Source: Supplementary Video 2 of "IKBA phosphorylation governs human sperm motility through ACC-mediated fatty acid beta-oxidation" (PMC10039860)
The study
The authors ask whether IKBA, an inhibitor protein of the NF-κB pathway, has a role in mature human sperm, which do not transcribe or translate genes. They use Bay117082, an inhibitor of IKBA phosphorylation, and measure swimming by computer-assisted sperm analysis (CASA).

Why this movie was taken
It is one of a pair, with and without Bay117082, from sperm with a relatively low basal curvilinear velocity (VCL; the paper's low group is 100 µm/s or less). Live human sperm were incubated in BWW medium for 10 min before recording. Which member of the pair this is remains unsure: the file description says Video 2 is with Bay117082, but the supplementary PDF says it is without. The usual dose in the paper is 25 µM; it is not stated for this video. Single panel, bright objects on a dark field; no fluorescent marker is described. No clock, scale bar or label is seen in the first and last frames; frame interval and scale are not given.

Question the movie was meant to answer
How do the sperm swim in this condition, in speed and in shape of path, for comparison with the other member of the pair?

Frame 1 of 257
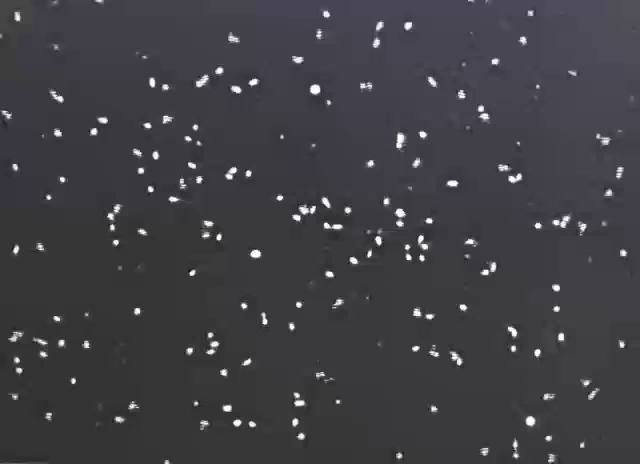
Each human sperm cell is a compact head pushed by a flagellum, and in this population well over a hundred heads lie scattered singly or in small groups, with no large clumps. The heads scatter light strongly and appear as bright ovals, while the thin flagella are almost invisible, so the beat must be inferred from how each head travels. In sperm generally, dynein motors burn ATP to slide the axoneme's microtubules, and calcium, bicarbonate, cAMP and protein kinase A tune the beat. Mature sperm neither transcribe nor translate, so any effect of IKBA on swimming would have to work through proteins already present, such as changes in phosphorylation. Bay117082 blocks IKBA phosphorylation, and the comparison asks whether this alters speed or path; whether this sample received it is uncertain.

The population already looks mixed. Many heads are crisp ovals, as expected of slow or still cells, whereas others are split into comb-like stripes, probably because they moved between the two interlaced halves of the video frame. Heads point in many directions, with no obvious common alignment. A few larger, rounder bodies may be non-sperm round cells or out-of-focus heads. One frame cannot give speed or path.

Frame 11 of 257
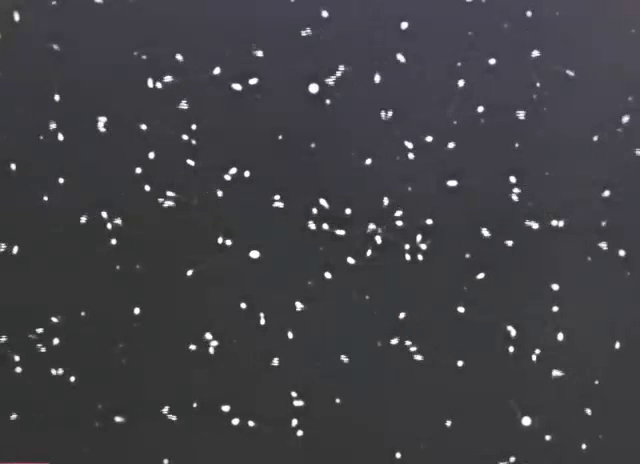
The sperm split into two functional groups: some swim under their own flagellar power, while many neighbours hardly move. Travelling heads cover several head lengths in different directions past nearly fixed ones, so bulk flow cannot explain their movement. Their short paths are straight or gently curved, and none shows clear tight circling or thrashing. In one right-of-centre group, overlapping heads separate and one swims away while its neighbours shift only slightly, so this was probably a chance crossing rather than adhesion.

The movers are probably sustaining flagellar waves with ATP-driven dynein. The near-still cells could be dead, energetically quiescent or stuck to the chamber; this interval cannot distinguish these. The striping on moving heads supports the earlier interlacing explanation, but some frames nearly repeat, so single steps are a poor measure of speed. A faint tail-like line beside one large round body suggests it may be a sperm rather than a round cell.

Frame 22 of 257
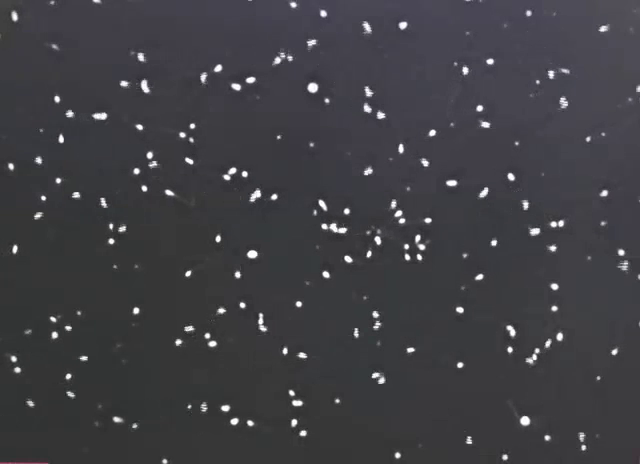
The motile sperm keep making net progress, but my two-group split was too simple because some cells swim at intermediate speeds. Right of centre, one head hesitates and then swims several head lengths away. A second, farther to the right, advances a similar distance but weaves from side to side, as expected when each flagellar bend swings the head. Between them and the centre, one of two adjacent heads edges away along an irregular path while the other turns almost in place. These slow cells probably still have active dynein, but a weak beat or a grip on the glass wastes much of its thrust.

The compact group just right of centre keeps its arrangement while other sperm pass, so those cells are immotile or anchored. Swimmers still share no heading. I see no clear tight circling or star-like thrashing, so nothing resembles hyperactivation, which in other work requires calcium entry through CatSper. None of this reveals whether Bay117082 is present.

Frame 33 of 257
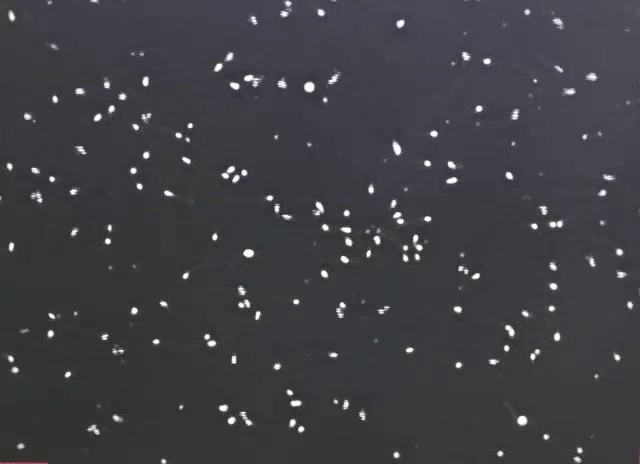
The motile sperm keep swimming independently, and crossings barely disturb them. Below centre, three heads pass close together, then two continue one way and the third the opposite way, which supports chance crossing rather than adhesion. Nearby, one of two touching heads swims off about five head lengths on a nearly straight path while its partner stays put. Another touching pair separates as both advance on similar headings.

Left of centre, two swimmers overlap beside a still head and then part. One weaves on past that head, and such weaving lengthens the path measured by VCL without adding equal forward distance. The other swims about three head lengths into the open side of a still trio and stops there as a crisp fourth head. Its beat has probably weakened, or it has caught on the glass, so a cell can pass from progressive to arrested within about ten frames.

The still cells, including the compact group, share a tiny common displacement, probably stage or fluid drift, so it is no evidence of their own motility. The swimmers' much larger, divergent movements remain self-powered. There is still no clear circling or thrashing, and no sign of whether Bay117082 is present.

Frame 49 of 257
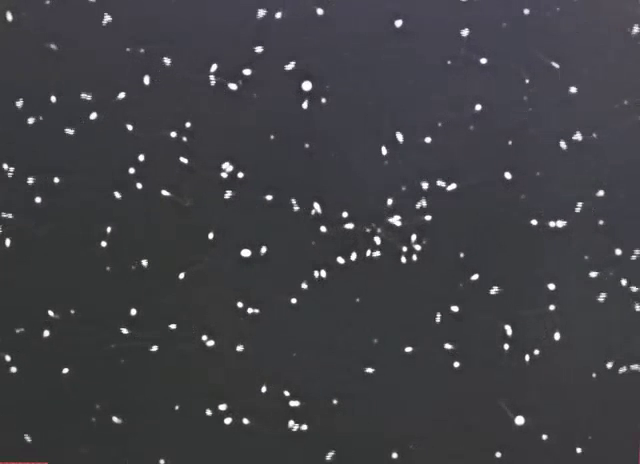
The motile sperm are still propelling themselves forward, and this interval shows that encounters with other cells sometimes accompany a change of course or a slowing. Near the centre, two swimmers cross and part: one continues away, while the other advances toward a still pair and then doubles back. Another slips around the large round body above centre and slows beside it as a crisp oval, without clearly binding. Contact and local flow could deflect a beating cell like this, but a spontaneous change in flagellar asymmetry is equally possible.

Elsewhere, one sperm leaves an overlapping neighbour and travels several head lengths, and another swims about five head lengths smoothly past the round body left of centre. In the loose central cluster, one head creeps one to two head lengths relative to its fixed neighbours, so at least some slow cells there are probably weakly motile rather than dead. The tight group to its right stays fixed. A single reversal is not hyperactivation, and treatment remains undetermined.

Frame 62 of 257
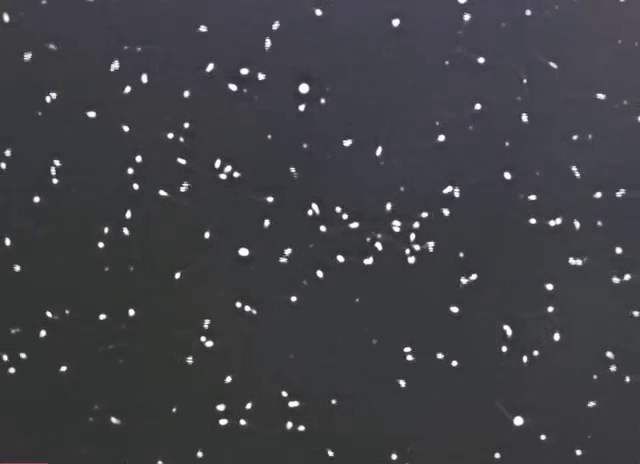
The progressive sperm turn flagellar beating into a forward path with a strong sideways swing. Right of and above centre, one catches up with a slow neighbour, passes it and travels about six head lengths, its head stepping alternately to either side. The neighbour only pivots, so it probably beats weakly or against a tether. Left of the central cluster, another swimmer weaves about four head lengths. Bending waves swing the head against the tail, so VCL would exceed straight-line speed here; sparse sampling hides the true beat frequency.

Below centre, one sperm leaves a touching partner, which stays put, and runs about four head lengths beside another swimmer. Their matched course and pace could reflect hydrodynamic coupling or coincidence.

The sperm that slowed beside the large round body now keeps its position there, so it has stopped or become tethered, making brief contact less likely. No tight circling or thrashing is clear, and treatment remains undetermined.

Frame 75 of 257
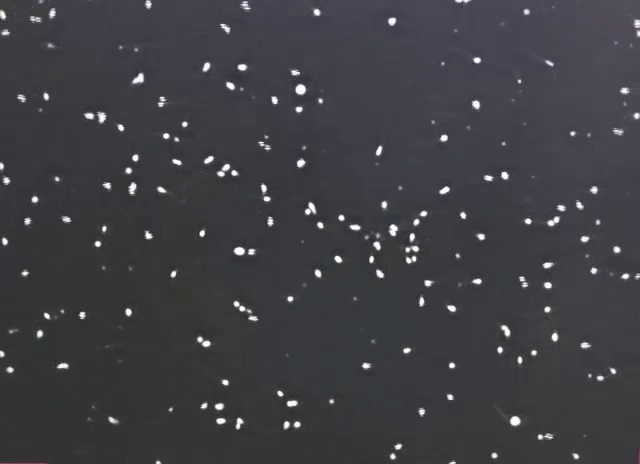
Sperm that look still over one interval can still be mechanically active. In the four-cell group left of and above centre, the outer head is probably the swimmer that stopped among the still trio about forty frames ago. It holds roughly the same angle, then abruptly turns by about 20 degrees and shifts nearly a head length outward, becoming striped for a moment before it is crisp again, while its three neighbours stay put. With no swimmer clearly striking it, a brief burst of beating against a tether is the likeliest cause. Farther left, one crisp head creeps into contact with a still neighbour, and another pauses before weaving off about three head lengths. My crisp-versus-moving distinction therefore overcounts truly immotile sperm.

Established swimmers remain progressive: two converge below the round body above centre and overlap, one after weaving about six head lengths. Between there and the centre, a slower sperm slips past a fixed head with little loss of course. Another leaves its touching partner and ends beside the large round body left of centre; binding is undecided. The sperm below the upper round body stays put, supporting arrest or tethering. There is no clear circling or thrashing.

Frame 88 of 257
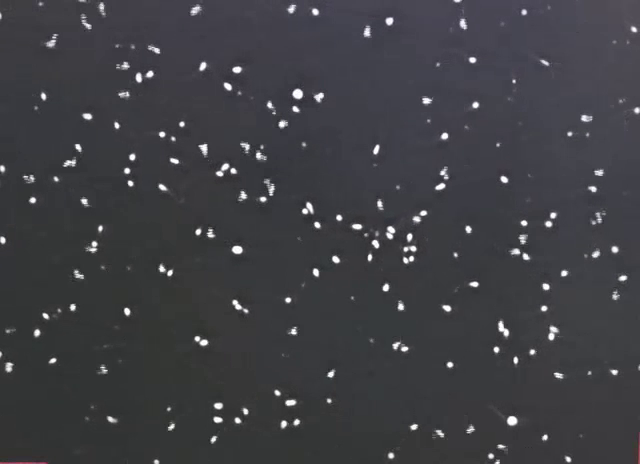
The round bodies are not trapping sperm: two swimmers pass them while beating. The sperm beside the body left of centre, whose binding I left undecided, crosses its edge, emerges on the far side and continues to a still neighbour. Another meets the upper body from above and rounds it to its far flank. During this contact the body shifts about two-thirds of a head length away from the side the sperm arrived on, while the other round bodies only drift, so the swimmer's thrust probably pushes it. The sperm below that body still has not swum off, so its arrest probably reflects its own tether or weak beat rather than general stickiness.

The group of four supports intermittent activity. The outer head, the one that turned before, stays crisp and in place for most of the interval, then suddenly becomes striped and moves about a head length away, leaving the still trio behind. It stopped there only for a time, so a stronger beat or a loosened tether could explain its departure.

Farther left, two sperm leave a still neighbour in opposite directions. The descending one passes close to an ascending swimmer, and both hold course, so a near encounter need not redirect the beat. Paths remain progressive, without clear circling or thrashing.

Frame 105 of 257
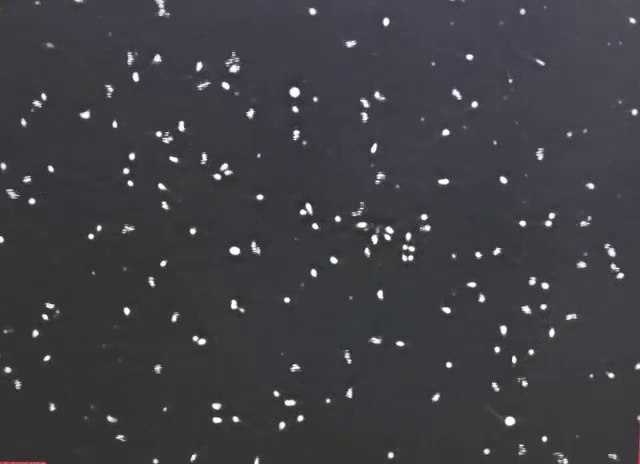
The motile sperm keep enough thrust to swim past still neighbours without being captured. Left of and above centre, one runs about six head lengths, briefly overlaps the outer head of the fixed trio, then continues past it. The trio keeps its arrangement, consistent with crossing at a different depth or only glancing contact. Left of the nearby round body, another sperm meets a still head, passes it and swims a similar distance on a gently weaving path, leaving the other in place. Both runs support a sustained beat that can outlast an encounter.

A slower state is also visible farther up and left: one head of a close pair edges about two head lengths from its partner, nearly pauses, then moves again. Its flagellum is probably beating weakly or against a tether, adding to the evidence for intermittent activity.

The compact group right of centre remains fixed while swimmers go in different directions. Clear circling or thrashing is still absent, and treatment remains undetermined.

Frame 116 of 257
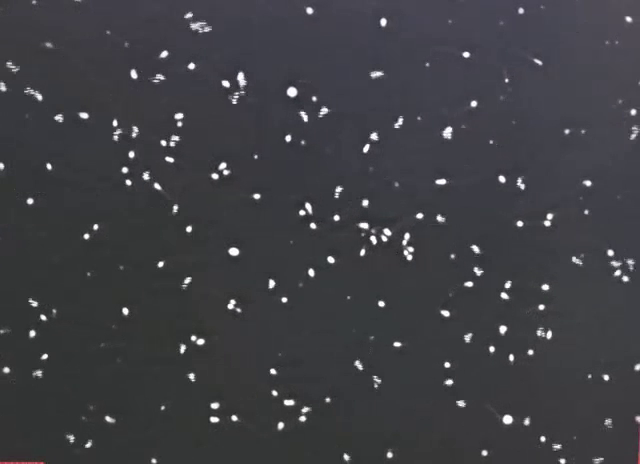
The sperm that had stayed arrested below the upper round body starts moving again, so its arrest was reversible. It creeps off slowly, then reaches about two head lengths from its resting place, its head now striped like other moving cells. A swimmer approaching from the right was still several head lengths away when this began, so contact did not release it. A weak beat probably strengthened, or a tether gave way. Just below, another sperm does the reverse: it slips about a head length, then holds its place as a crisp oval. Cells therefore switch between motile and quiet states in both directions, over seconds or less if playback is near real time.

Established swimmers keep their thrust. One leaves the round body left of centre and weaves about five head lengths. Farther up, several converge around a fixed head without dislodging it, so crowding alone does not free anchored cells. Clear circling or thrashing remains absent, and treatment undetermined.

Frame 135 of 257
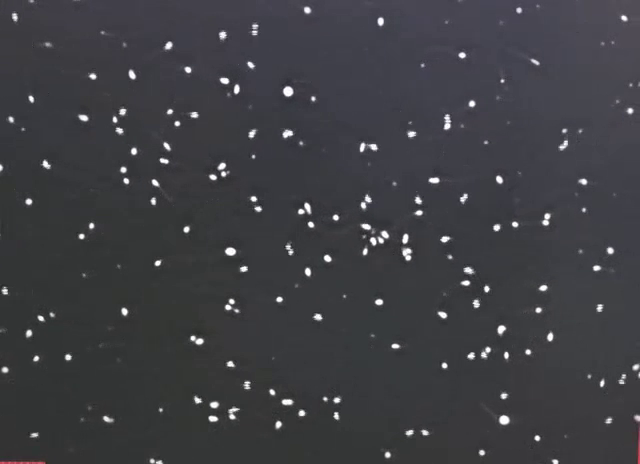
The sperm that restarted below the upper round body has recovered sustained propulsion. Two movers there separate and run several head lengths in nearly opposite directions; they come too close to tell which is the restarted cell, but neither stalls. Its earlier arrest was therefore not exhaustion, and a released tether or a renewed beat remains likely. The neighbour that had just gone quiet stays put.

Swimming speed differs widely among active cells. To the right of this body, one sperm leaves a still partner and swims eight or nine head lengths to another fixed head, while a second weaves in and replaces it beside the partner. A third, right of the compact group, gains only about three head lengths with marked sideways steps, so more of its motion probably goes into lateral swing than progress.

Another threads through the loose central group without being held. Paths remain progressive, without clear circling or thrashing, and treatment is still undetermined.

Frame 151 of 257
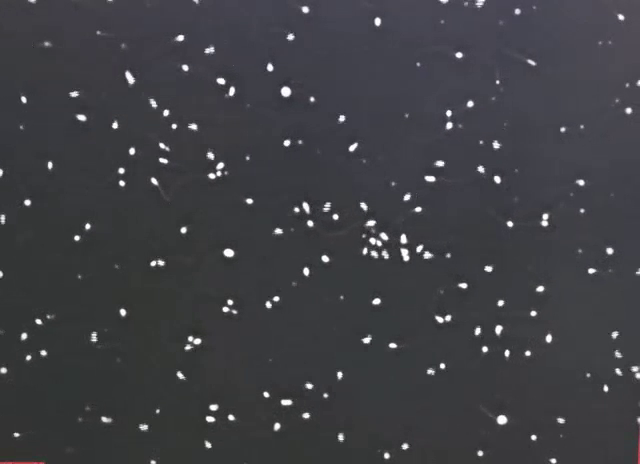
Motile sperm penetrate the compact group right of centre without breaking it up. One leaves a still cell above and to the right, weaves about seven head lengths and enters a gap in the group. A second comes in from the upper edge, and both remain striped, as moving cells do, beside fixed heads. The crowded cells probably stay anchored, and the swimmers' thrust exceeds any weak adhesion or drag there.

Just right of the group, two sperm head toward it at different paces. The follower covers five to six head lengths while the leader gains three to four, so similar surroundings do not equalise speed; beat strength or surface contact probably differs.

Above, one sperm leaves a still partner and crosses a descending swimmer, and both keep their general course. Below the group, another zigzags while still advancing, and a slower one ends beside a fixed head, where capture is undecided. No circling or thrashing is clear, and treatment remains undetermined.

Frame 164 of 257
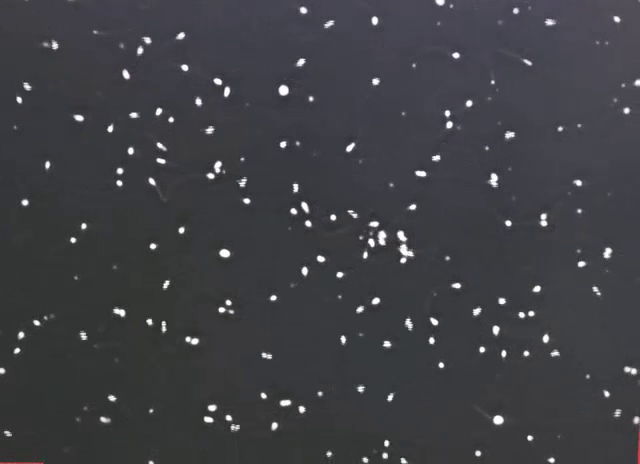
The swimmers that entered the compact group are probably not being captured: two striped heads at its lower edge, likely the intruders, leave together. They stay within about a head length of each other at first, then diverge. One veers away at a slower net pace, while the other runs past the still head below the group without stopping. Their brief pairing could be hydrodynamic coupling, but the split shows they were not firmly attached. Meanwhile, approaching sperm slip between the heads on the group's right side, leaving the fixed cells largely in place.

Farther below, a weaving sperm gains about five head lengths past another still head, swinging to alternate sides as its flagellum probably bends in alternation. To its right, the slower cell whose capture I left undecided creeps around its partner and separates by about two head lengths, so it was not permanently bound. Similar encounters thus cost a weak swimmer more time than a strong one.

Clear circling or thrashing is absent, and treatment remains undetermined.

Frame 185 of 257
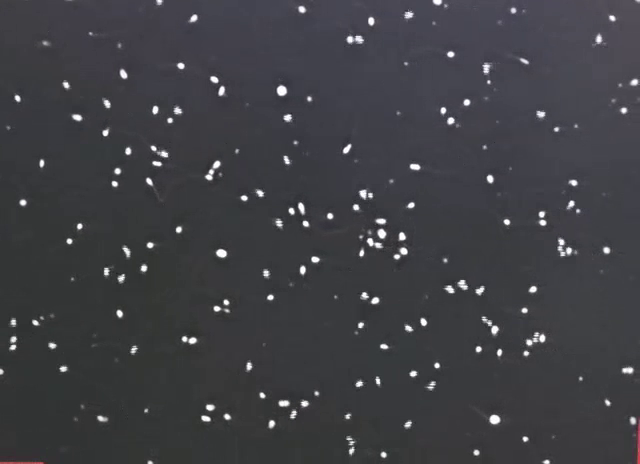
Motile sperm can swim through a loose set of anchored cells in opposite directions without being stopped. In the ring of still heads at lower right, one sperm enters from the outer side, passes over a fixed head and runs about nine head lengths to a larger one, while two others advance the opposite way at a slower net pace. They all pass one another and keep their general courses, so each probably has enough thrust of its own to resist brief flow or contact from neighbours.

Above the ring, a weaving sperm meets one still head, slips past it and climbs to a second. That second head, crisp until then, now looks striped. It may have begun to beat or been jostled by the visitor, but overlap with another mover could look the same.

Farther up, a sperm leaves its fixed partner and travels about ten head lengths, with its course bending only gently. Clear circling or thrashing remains absent.

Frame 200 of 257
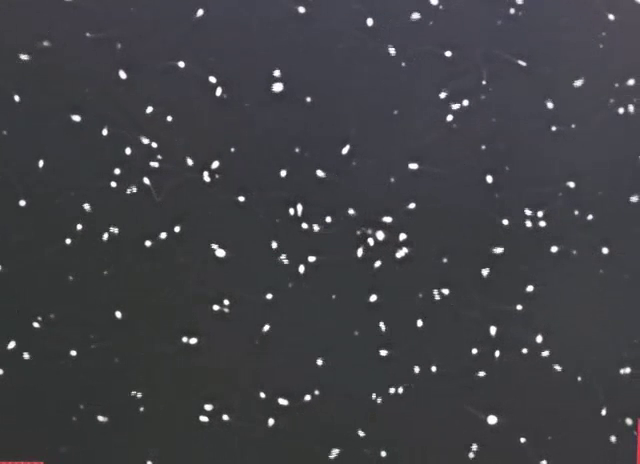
The swimmers keep using their own thrust to move between anchored cells, and a still head can look active merely because another sperm crosses it. Below and to the right of the compact group, the head whose striping I noted is crisp again in the same place, so overlap or brief jostling is likelier than a newly started beat. Another sperm leaves a still neighbour, runs across this head and emerges beyond it after about seven head lengths.

Two other swimmers nearby show how unequal motile cells are: one gains five or six head lengths while the other wavers and gains only two or three, probably because its beat is weaker or less symmetric. Farther up, two sperm reach a fixed pair and come out on its far side, leaving the pair's spacing intact.

A different sperm swims up to the upper round body, overlaps it and leaves on its far side. The body is carried about half a head length along the swimmer's course, as it also moved under the earlier contact, so the sperm probably pushes it and does not stick to it. Clear circling or thrashing remains absent, and treatment undetermined.

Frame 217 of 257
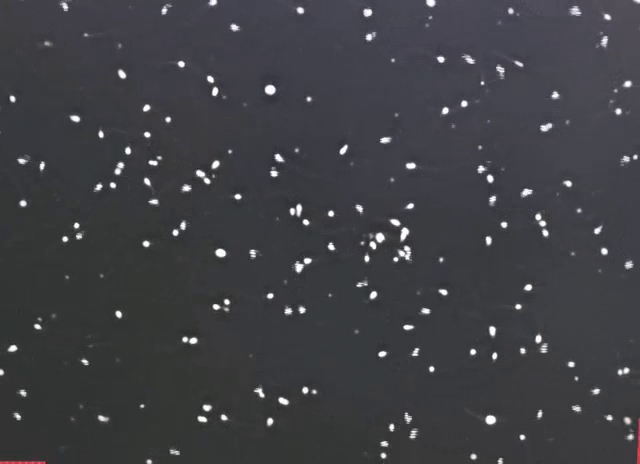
The compact group right of centre is loosely held rather than rigid. One swimmer runs up into its right side, where overlapping heads then spread into a looser cluster, and another leaves a still neighbour on the left side and gains about four head lengths. A head on its upper edge creeps about a head length against the common drift, so it is probably beating weakly or being pushed by a neighbour or local flow. My earlier description of this group as fixed was too absolute.

Farther up, two swimmers leave the fixed pair in opposite directions. One curves about ten head lengths, so its beat probably carries a changing asymmetry, while the lower fixed head shifts slightly. The sperm crossing the upper round body swims clear by about eight head lengths.

On the left, a still sperm's sharply bent flagellum keeps its shape and heading for most of the interval, so it shows no beat now. The head turned slowly by about 30 degrees between frames 75 and 151, however, so the cell is held loosely enough to pivot. Clear circling or thrashing remains absent.

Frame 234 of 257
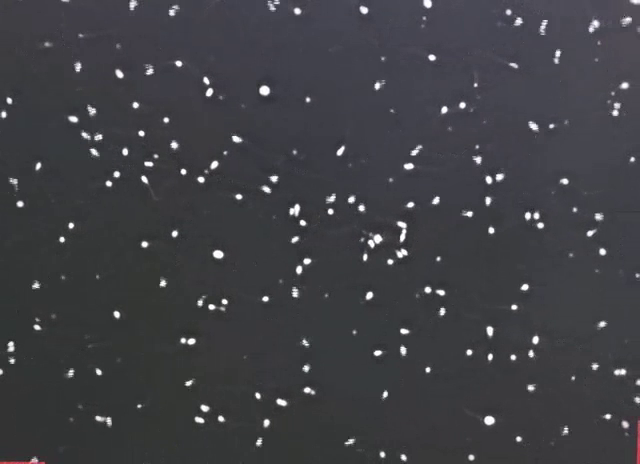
The compact group right of centre again fails to hold the sperm that enter it: two heads work free of its crowded right side and diverge, one gaining about seven head lengths and the other less, while the cells left behind regain their tighter arrangement. The loosening I noted last time therefore came at least partly from swimmers passing through, rather than from the group itself coming apart.

Below the group, two sperm ascend on similar headings. The leader gains about three head lengths, then its head turns crisp and it nearly stops beside a still cell, while the follower keeps weaving forward for about seven. A weakened beat or brief surface contact could have slowed the leader. Another sperm swims away to the left for about eight head lengths on a nearly straight course, its head swinging regularly to either side, so strong propulsion persists late in the recording.

On the left, the bent flagellum still trails from its still head, with no visible beat. Clear circling or thrashing remains absent, and treatment undetermined.

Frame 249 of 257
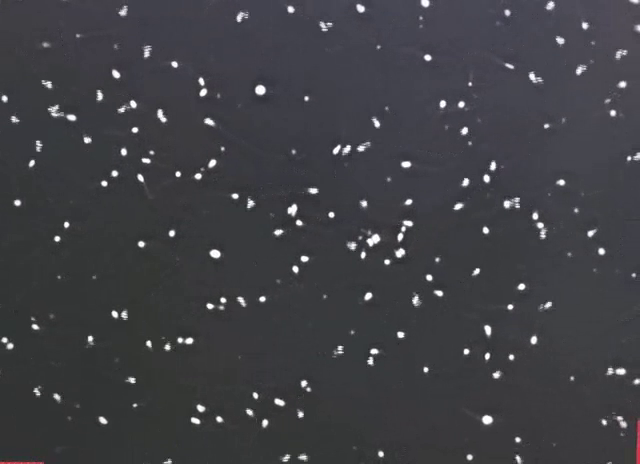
A beating sperm need not make progress, and a close trio above the compact group right of centre shows this. One head weaves upward about six head lengths to a still cell, where another swimmer converges from the opposite side. A second descends to the group's left edge. The third stays within about a head length of its start, yet its head stays repeatedly striped, so its flagellum is probably beating against a tether or too asymmetrically to advance. Such sideways motion would raise VCL without adding forward distance.

Below the group, the leader that nearly stopped keeps a crisp head and only creeps, gaining about one and a half head lengths past its still neighbour, while what is probably its follower overtakes it and continues for about six. The leader's slowing therefore lasted longer than a brief pause but was not complete arrest, and similar surroundings did not stop the other cell.

On the left, the bent flagellum is unchanged, with no visible beat. Near the end, progressive, weaving, hindered and still cells coexist, without clear circling or thrashing; treatment remains undetermined.

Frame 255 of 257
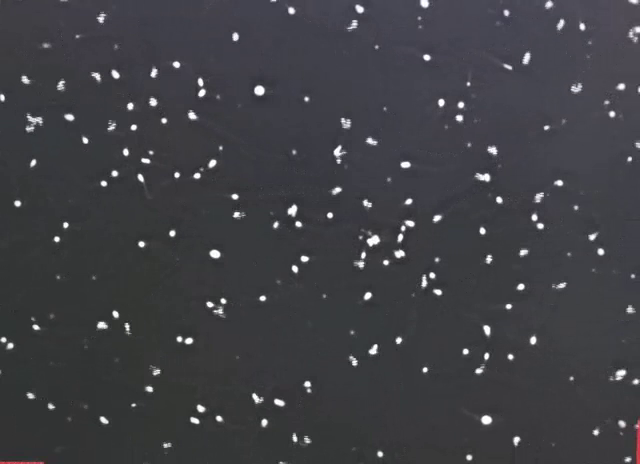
The population is still mixed at the end of the record: cells meeting at the same spot continue to behave differently. Above and to the right of the compact group, one sperm steps about two head lengths away from a still head while another creeps in from the opposite side and touches it. Farther right, an overlapping pair separates: the striped head swims off about three head lengths, while its crisp partner drifts only about one the other way, probably with a weaker beat. Just below, a third leaves a fixed pair by a similar distance.

The sperm that reached the compact group's left edge slips down past it without disturbing the anchored cells, so it was not captured. On the left, the bent flagellum remains unchanged.

Motion here is progressive, often weaving, and mixed with hindered and still cells, without clear circling or thrashing. Without a scale or the paired movie, it cannot show whether Bay117082 altered VCL.

